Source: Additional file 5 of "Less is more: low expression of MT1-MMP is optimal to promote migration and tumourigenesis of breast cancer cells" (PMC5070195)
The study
The authors made human breast cancer cell lines that stably express different amounts of the membrane protease MT1-MMP, which can cut extracellular matrix, and compared their matrix degradation, migration, viability and behaviour in 3D culture and chicken embryos.

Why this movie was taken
It is one of four matching movies (parental MCF-7 and lines C1, C2 and C3). By file order this is C2, an MCF-7 clone with an intermediate MT1-MMP transcript level among the three lines. Cells express zsGreen (green, fills the cytoplasm) and sit on a coverslip coated with Alexa594-labelled gelatin (red); local loss of red signal is the readout for gelatin degradation. The text indicates control medium (0.1 % DMSO). Single panel, green and red overlaid, fluorescence microscope, 10× magnification, one frame every 10 min; the printed clock (hours:minutes) runs from 00:00 to 19:50. Scale bar 100 µm.

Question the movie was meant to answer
How do individual cells of this line move over about 20 h, and does the gelatin beneath them change, and if so where and when?

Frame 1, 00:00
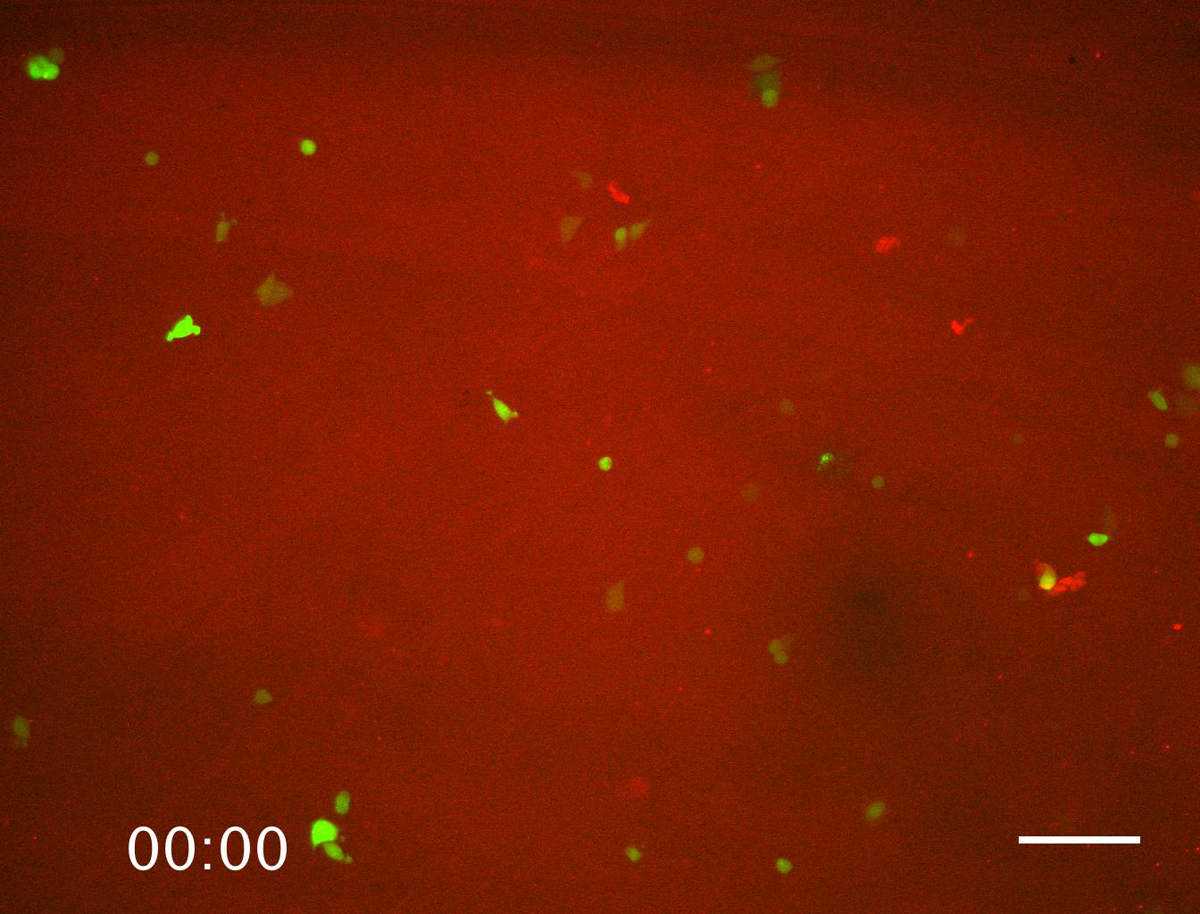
These are MCF-7 breast cancer cells, by file order clone C2, engineered to carry MT1-MMP, a zinc protease anchored in the plasma membrane. From other work, parental MCF-7 cells are epithelial, poorly invasive and make little or no MT1-MMP. Where the enzyme reaches the surface facing the matrix, often at invadopodia, it can cut gelatin and collagen and activate pro-MMP-2. Adhesion and actin-driven protrusion move the cell, so the labelled gelatin can record both where a cell cut and where it travelled: a spot suggests local digestion, a track digestion during migration. The experiment asks whether this clone's intermediate transcript level is enough for either, without inhibitor.

At the start the cells are sparse, mostly single or in groups of two or three, so most have free matrix around them. Many are still compact and round, probably incompletely spread, while a few are angular or elongated with short protrusions, showing that adhesion and polarisation have begun. Their zsGreen content varies widely, which does not report MT1-MMP level. The gelatin is largely continuous, with no cell-width tracks. A tiny dark patch beside one elongated cell and another around a granular cell could be early digestion or coating defects; the broad dim area is probably uneven coating or illumination. Bright clumps, one touching a cell, are probably gelatin aggregates.

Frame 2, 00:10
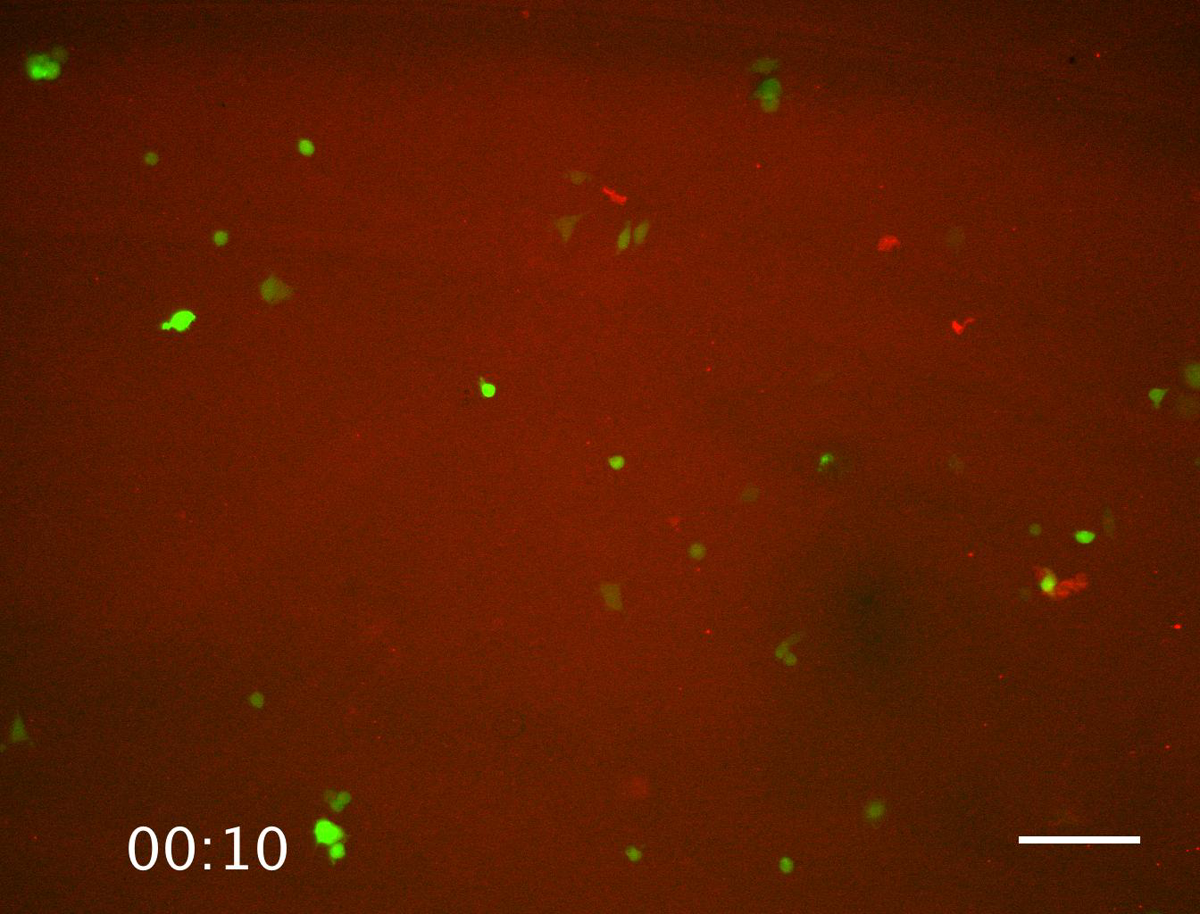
The cells are still changing their grip on the gelatin, some spreading while others let go. The elongated cell beside the small dark patch has pulled in its far end and gathered into a compact body about 20 µm nearer the patch. Probably actomyosin contraction outpaced weak adhesions; mitotic rounding is another possibility. Its zsGreen brightens because the cell is thicker, not because it made more protein in 10 min. Another angular cell has also rounded up, whereas one cell near the pair at the top becomes more spindle-shaped and a cell at the left edge now has a tapered, triangular outline, as expected if actin-driven protrusions are finding anchorage. A few faint round cells vanish or appear, probably loosely attached cells drifting.

The gelatin signal falls across the whole field, including far from cells, so bleaching or illumination is likelier than proteolysis. The dark patch has not clearly grown, and the displaced cell leaves no track.

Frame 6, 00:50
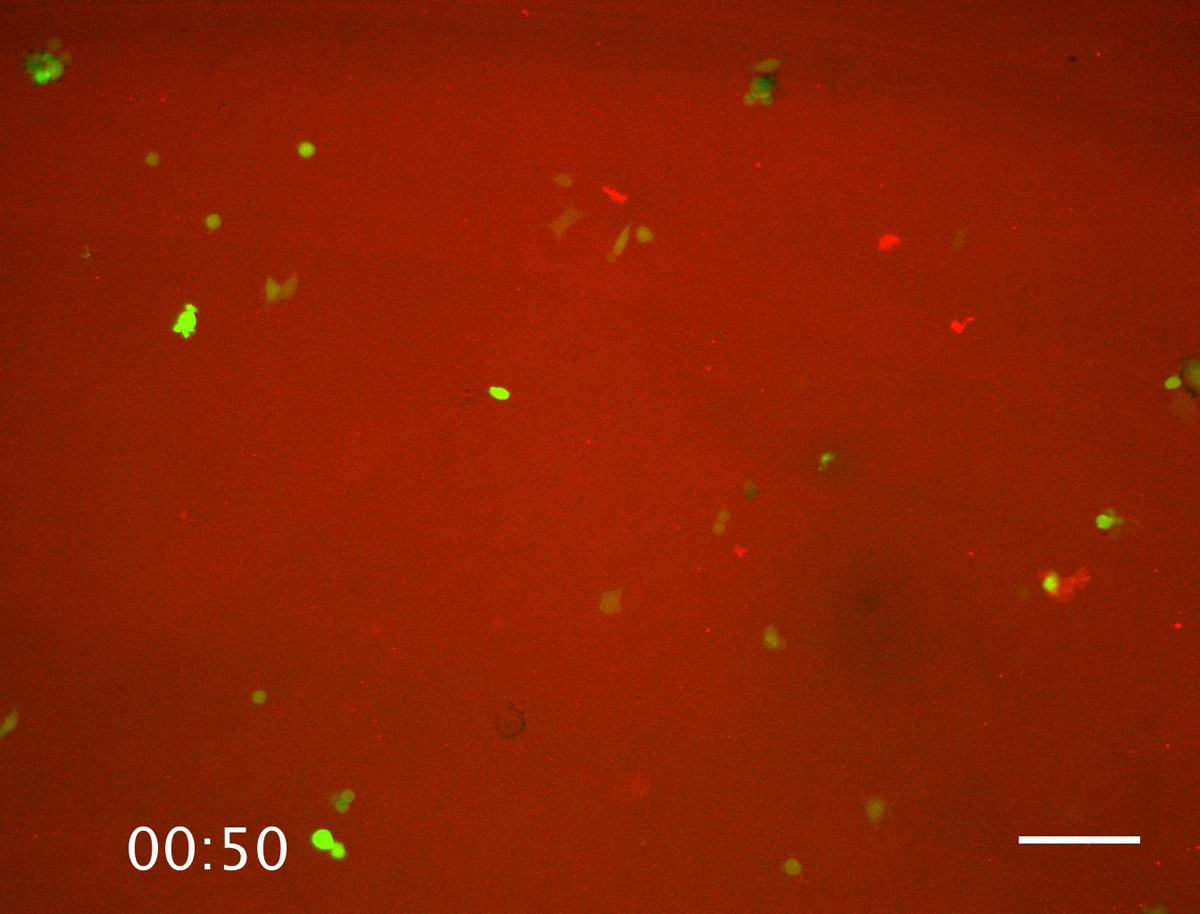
The cells are probably starting to cut the gelatin at fixed, cell-sized sites. Well below the cell beside the small dark patch, a broken ring about 25 µm across, barely traceable at 00:10, darkens in place by 00:20 and stays. Its size and rim suggest digestion at the edge of a spread cell, perhaps by surface MT1-MMP at peripheral adhesions or invadopodia. No zsGreen cell sits there, so an unlabelled or departed cell, or a coating defect, remains possible. Dark gaps also become clearer among the clustered cells near the top and right edge.

Right of centre, a round cell becomes two equal, smaller bodies that touch at 00:40 and stay together at 00:50. This is probably a division just completed, although two overlapping cells parting could look similar, and the gelatin under them is intact. Migration is modest and uneven: the cell near the patch moves about 12 µm away, pulling in a tail and leaving no track, while one cell at the right travels about 20 µm. Two rounded cells vanish, probably detached. The gelatin signal now rises field-wide, so illumination or exposure explains the earlier dimming better than bleaching.

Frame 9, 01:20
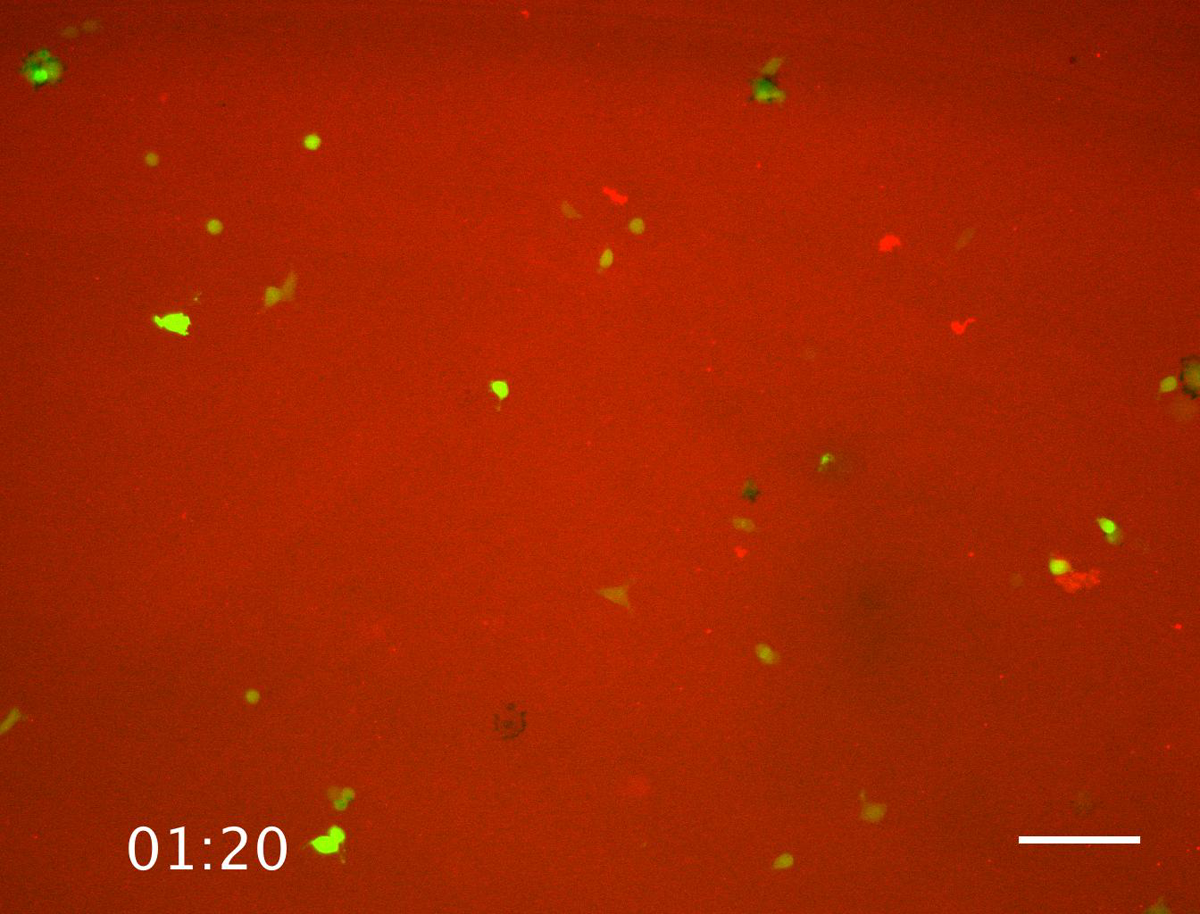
The cells are probably digesting gelatin where they sit, with little sign yet of cutting while they travel. The best new evidence is a dim zsGreen cell right of centre, which stays put while the gelatin at its footprint darkens stepwise into a ragged spot about 15 µm wide. Surface MT1-MMP held at matrix contacts would produce such a stationary spot. The vacant ring also resolves into separate dark puncta with a central spot, resembling podosome- or invadopodium-like sites, though field-wide brightening exaggerates its contrast. The cluster at the right edge now shows a clearer scalloped dark rim.

Other cells reshape and move without leaving tracks. The brightest cell on the left rounds, then draws out to a taper after shifting about 10 µm; the cell near the small patch puts out a thin process. One cell becomes sharply triangular, while a spindle-shaped neighbour rounds up between 01:10 and 01:20. The cell touching the gelatin aggregate moves about 15 µm, and the aggregate shifts too, perhaps because the cell is pulling it.

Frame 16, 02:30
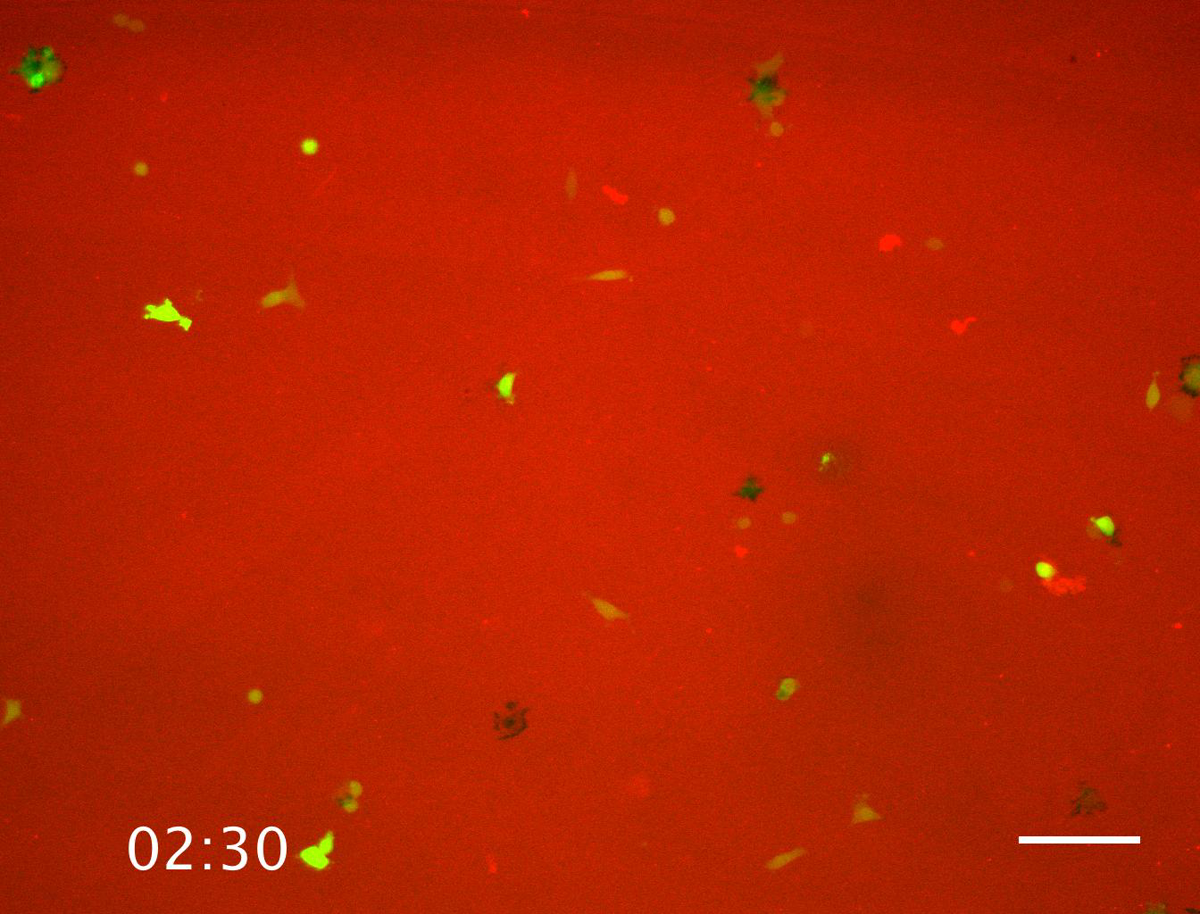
The cells are digesting gelatin mainly where they stay put. The dim stationary cell right of centre enlarges its spot into a jagged star about 25 µm wide, its arms probably marking separate protrusions or adhesions that deliver MT1-MMP. The scalloped losses beneath the top clusters and right-edge cell also spread. A ragged patch near the lower right darkens under a very dim zsGreen cell that settled there around 01:20. The ring fills in too, still with no detectable zsGreen, so its maker may be unlabelled.

One cell below the star travels about 30 µm between 01:20 and 02:00 without leaving a track, then stops; the gelatin beneath it begins to darken by 02:10 and has lost about a quarter of its signal by 02:30. Cutting can therefore become visible within about half an hour of settling. A spindle cell rounds by 01:40, then re-extends along a new axis by 02:00, over intact gelatin. The central bright cell extends and retracts in place, with faint darkening now at its flank. The two bodies from the probable early division have moved apart and leave no loss. The aggregate again shifts with its attached cell, supporting traction.

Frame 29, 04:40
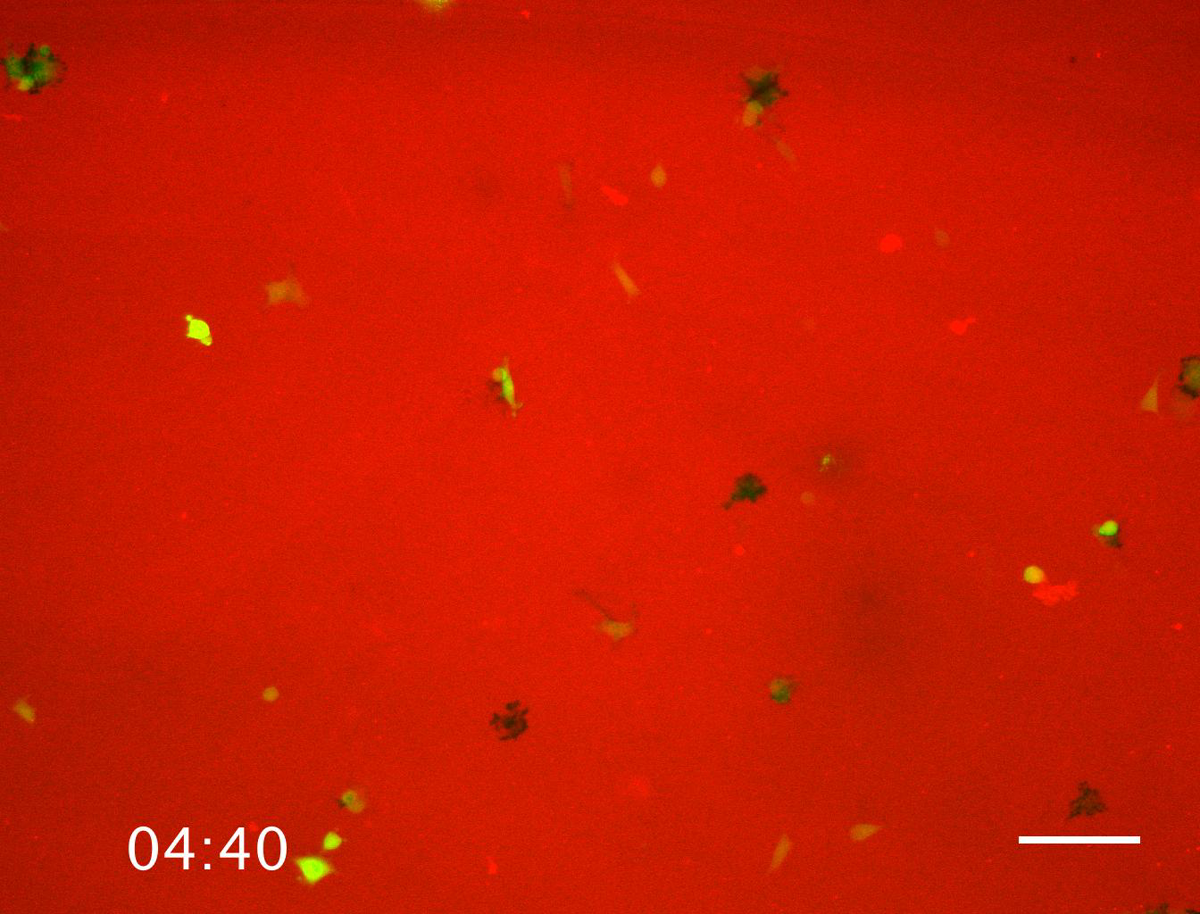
The strongest digesters stay put and eat outward in the gelatin. The dim cell right of centre widens its star to about 35-40 µm by adding a new arm, which probably marks a fresh protrusion delivering MT1-MMP. The upper-left cluster's scalloped margin also spreads outward, and the ring's puncta merge. Jagged edges beside intact gelatin favour contact-limited cutting over freely diffusing protease. The central cell now has clear loss along one flank.

The top cluster keeps cycling while it digests: one of its cells is a bright round body from 03:50 to 04:10 and two bodies by 04:30, a probable division. A small cell leaves this cluster after 03:30 and elongates about 25 µm away, with only a very faint streak in the gelatin behind it. Below centre, a cell moving about 17 µm has a clearer dark streak behind it, a first possible track or digestion under its trailing process. The brightest cell at left moves about 30 µm and a spindle cell turns, neither leaving a track; perhaps they carry less surface enzyme.

A bright round cell at upper left lets go after 02:30 and crosses most of the field, about 770 µm in an hour, far too fast for crawling, so it is drifting. Another probably drifted onto the central cell by 04:20.

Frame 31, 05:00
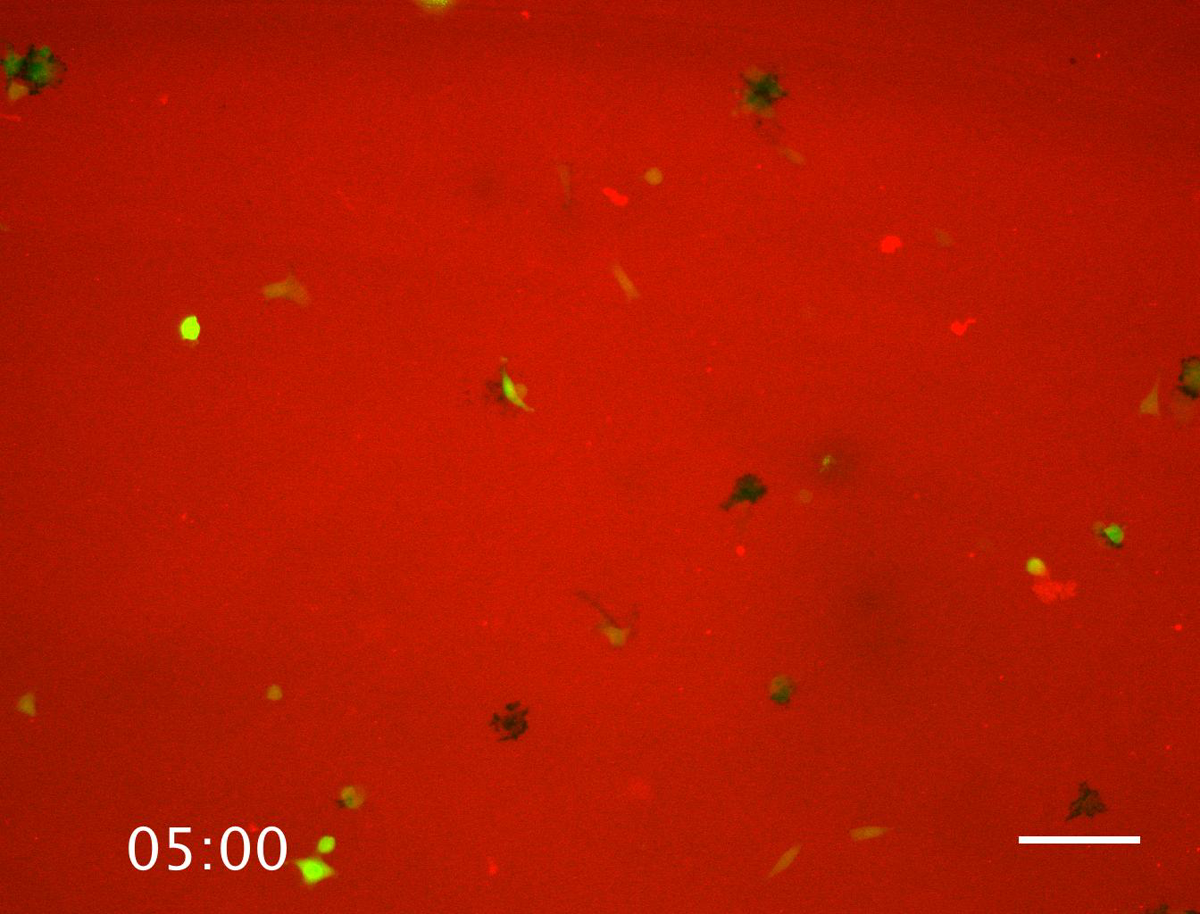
The cells keep digesting fixed sites, and the cell below centre now gives better evidence of cutting as it moves. It shifts only about 5 µm, but the dark streak persists behind it and a second, shorter one becomes clearer, so the two meet at the cell in a V. This fits gelatin cut beneath two trailing processes that are then withdrawn, more than a simple body-width track.

The dim star-forming cell thickens its lower arm, with faint darkening below, and the lower-right patch becomes more pointed, again suggesting cutting under protrusions.

Shape changes are faster: the central cell contracts by 04:50 and re-extends by 05:00, while the round cell beside it ends up on its opposite flank, so that neighbour is probably loosely attached. The digested gelatin stays dark through this. The brightest cell withdraws its processes and rounds, leaving no mark. The field-wide gelatin dimming is again probably illumination, not proteolysis.

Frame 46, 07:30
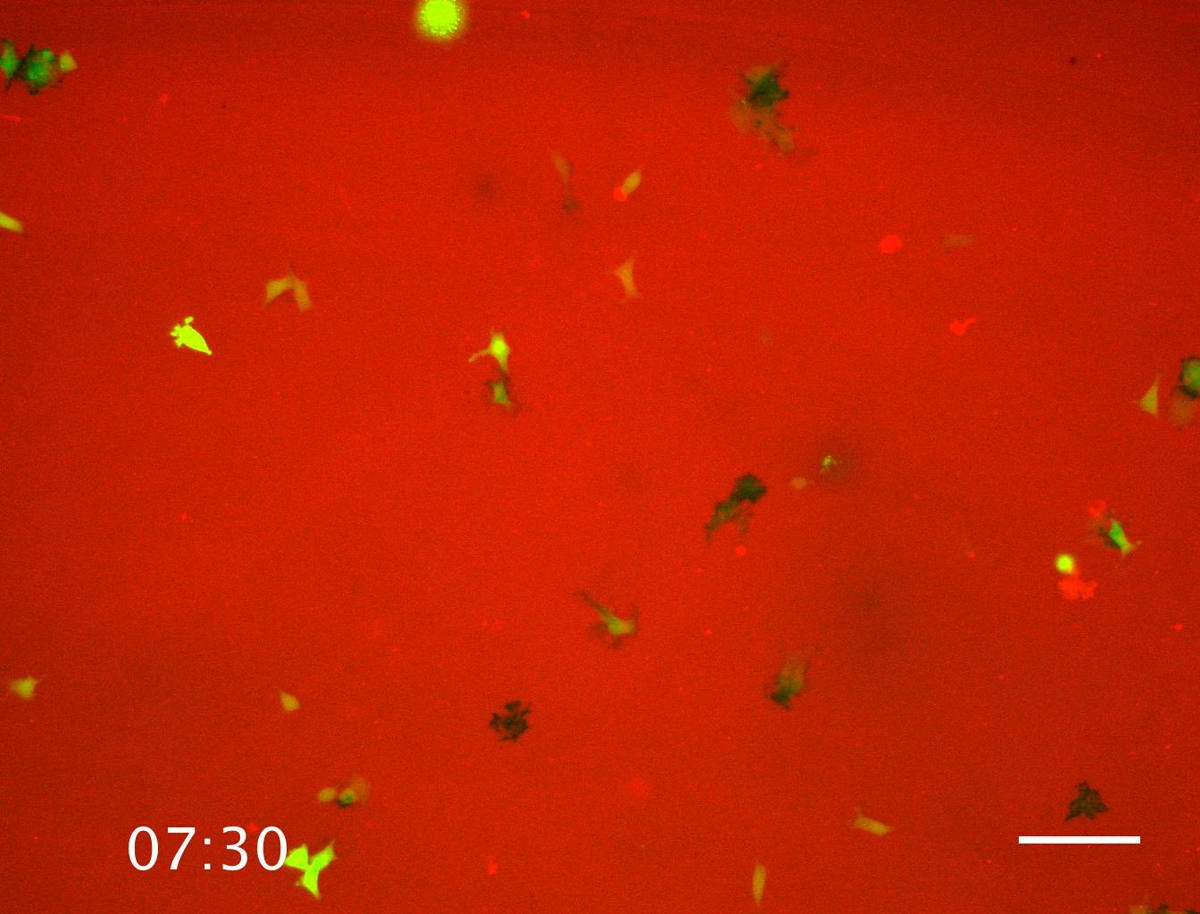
The strongest digestion zone now lengthens as cells move or spread off the old spot. The star's dim zsGreen stretches to one side from about 05:20 and by 06:20 resolves into an advancing body and a dimmer one still on the old spot, so two cells probably share this zone; a third faint body lies along a second prong. The gelatin darkens under the advance, taking the zone from about 40 to 70 µm, while the old spot stays darkest, as expected where protease contact has lasted longest. The earlier view that digestion occurs mainly in place therefore needs softening. In the top cluster, the path of the small departed cell darkens to about 20 % below its surroundings while that cell lingers and the cluster spreads over it. A cell below the star begins a similar stretch around 06:40.

The bright central cell climbs about 30 µm off its digested patch, leaving a dimmer cell there, with only faint loss beneath its new position. A dim spindle cell near the top gains a thin dark mark along its axis. The V-shaped cell re-extends along its old streak, with fresh loss beneath its body.

At lower left, a bright cell rounds by 06:10 and splits by 06:30 beside a neighbour, a probable division. A large granular cell spreads in from the edge over intact gelatin. Two cells pull gelatin aggregates, and the brightest respreads without digestion.

